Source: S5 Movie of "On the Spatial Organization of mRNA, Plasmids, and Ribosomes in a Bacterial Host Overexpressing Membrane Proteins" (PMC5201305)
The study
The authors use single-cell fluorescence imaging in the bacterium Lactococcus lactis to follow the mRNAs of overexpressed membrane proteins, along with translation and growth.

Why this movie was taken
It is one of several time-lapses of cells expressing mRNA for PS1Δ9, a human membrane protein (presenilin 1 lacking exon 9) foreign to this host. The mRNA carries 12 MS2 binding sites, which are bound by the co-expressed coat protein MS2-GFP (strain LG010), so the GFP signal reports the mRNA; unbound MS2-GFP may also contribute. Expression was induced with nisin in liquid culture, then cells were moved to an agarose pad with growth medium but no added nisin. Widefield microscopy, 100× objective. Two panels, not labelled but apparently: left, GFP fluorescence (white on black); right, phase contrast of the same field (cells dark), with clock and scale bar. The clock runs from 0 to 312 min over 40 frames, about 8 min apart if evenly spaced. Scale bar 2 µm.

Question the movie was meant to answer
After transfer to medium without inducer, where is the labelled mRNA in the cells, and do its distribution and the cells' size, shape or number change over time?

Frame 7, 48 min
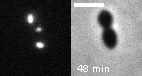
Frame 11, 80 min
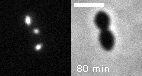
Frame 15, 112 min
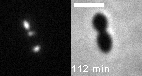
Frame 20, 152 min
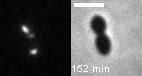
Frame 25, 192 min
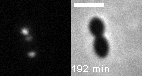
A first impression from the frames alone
The rounder cell's cluster moves along an arc just inside the envelope, and its long axis turns to stay roughly tangent to the wall. Seen: at 48 min the cluster lies beside one side wall, level with the cell centre and elongated along the cell. By 112 to 152 min it lies lower toward the constriction and tilts obliquely. By 192 to 232 min it is near the midline on the constriction side. From 256 to 312 min it is usually past the midline toward the opposite wall, with its tilt reversed. By eye, its distance from the cell centre stays about 0.2 to 0.4 µm (panel registration is uncertain), while it swings through roughly a quarter turn or more. Inference: a flat or elongated assembly sliding along the inner membrane, or within the shell between nucleoid and membrane, would give both the arc and the turning axis. A compact particle jumping between pockets explains the turning less well. Membrane association would be of interest because the message encodes a membrane protein, whose translation is normally coupled to membrane insertion. The earlier notes treat the advance and the tilt reversal as separate wandering events.

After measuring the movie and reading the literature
An mRNA cluster follows one bacterium's cell outline
Over about four hours, the labelled mRNA signal in one non-growing bacterium shifted stepwise from the cell's side round to the end facing its sister, and its long axis turned to stay roughly parallel to the nearby cell edge.

One cluster in one non-growing cell shifts along an arc and turns with the cell outline. This is seen in the images; why it happens is not testable here, because the movie has no membrane or DNA marker and no depth.

After registration, the MS2-GFP cluster in the rounder cell goes from the side (polar angle about -110°, frames 7-13) to the part facing the constriction (mostly +5 to +15°, frames 33-40). Its distance from the cell centre is 0.26 ± 0.05 µm, and the path bows well off a straight line. Its axis turns about 104° and lies within 30° of the local tangent in 31 of 34 frames. Shuffled, time-shifted and random-walk axes do not reach this alignment.

In the sister cell, the polar cluster rocks from side to side and tilts with position (rho = 0.77, frame-to-frame 0.79). So 2 of 6 clusters tested show frame-to-frame coupling. The other four, in S6 and S7, do not, although S6 has the expected signs. The middle S5 spot does not either.

Several measurements limit the claim. The cluster dwells, steps and reverses. It is nearly round in mid-passage. Its centre lies 0.28 µm inside the outline, not right against the envelope. In the sister cell the tilt per pixel is twice what a rigid wall-hugging body should give. A model of three or more fixed patches that exchange brightness fits about as well as a moving ellipse in the upper cell, and better in the sister cell; only two patches are disfavoured. The paper's average nucleoid nearly fills the cell width, so a gap at the side requires compaction, which the paper reports in general terms, or a position above or below the DNA.

I favour one elongated body wandering around the nucleoid (about 60%) over redistribution among peripheral patches (about 27%). Rolling or in-plane rotation of the cell cannot alone give the shift and the turn. Membrane anchoring remains possible but unproven; clusters forming without a ribosome binding site argue against translation as the anchor.

The paper describes crescents that become spots and calls the clusters immobile; its maps place this mRNA mainly outside the DNA zone. It shows no track or turning in the parts examined. The nearest prior work, PMC3636022, tracks nucleoid-confined protein aggregates. What is left as new is the hours-long, outline-following shift of an mRNA cluster in a single cell.

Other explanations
1. Redistribution of brightness among several fixed patches, themselves along the cell periphery: about 27%. Run now. Upper cluster: moving ellipse leaves 0.069 of the variance; two fixed patches 0.386 (leave-one-out 0.466), three 0.118 (0.139), four 0.067 (0.104), five 0.047 (0.079). Second cell: ellipse 0.347, three patches 0.208 (0.256). Two patches are disfavoured for both; three or more are not excluded and fit better in the second cell. Caveat: patches are free-form and can mimic motion.
2. Rolling about the long axis carrying fixed clusters: about 4% alone. For: top and middle spots drift oppositely (raw rho = -0.41). Against: it cannot give the 6 px axial shift; detrended lateral motions are uncorrelated (-0.10, 0.00, -0.25).
3. In-plane rotation of the upper cell: under 2%. Outline orientation stays within about ±8°.
4. Blending with the middle spot: about 2% alone. Holds after neighbour subtraction (0.80-0.89); may bias frames 18-24.
5. Misregistration, drift, focus, saturation: about 2%. GFP-only shift stands; alignment 0.84 after dropping frames 7-8 only, so later, lightly saturated frames remain in it; second cell rho = 0.74 in frames 14-40.
6. Compact particle hopping freely: about 4%; does not predict the axis coupling.

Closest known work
PMC5201305 (source; passages and most figures opened): same strain and message, polar crescents and spots, location maps outside the DNA zone; no tracking or orientation, and clusters are called immobile.
PMC3636022 (opened in passages; nearest): E. coli protein aggregates tracked by time-lapse diffuse passively and are confined to nucleoid-free space; membrane versus bulk position was tested. Left as new here: an mRNA cluster, over hours, with its long axis following the outline, in one cell.
PMC5966378 (opened in passages): DnaK-IpaC complexes held at the pole by the nucleoid, diffusing in nucleoid-free space after DNA loss. Protein, no axis reported in passages read.
PMC8637298 (opened in passages): single MS2-labelled mRNAs in B. subtilis constrained near membrane and poles; milliseconds to seconds, no large clusters.

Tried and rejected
Per-frame splitting of the two cells was unstable (upper area 147-222 px), so a registered template outline was used. End-cap moments failed for the upper S5 cluster, which leaves the cap (rho = 0.16). Rolling, rotation, blending, saturation and offset were tested; fixed patches were tested and only two patches disfavoured. All three spots fade (about 2.4- to 4.4-fold from frame 7 to 40), so fading was not interpreted.

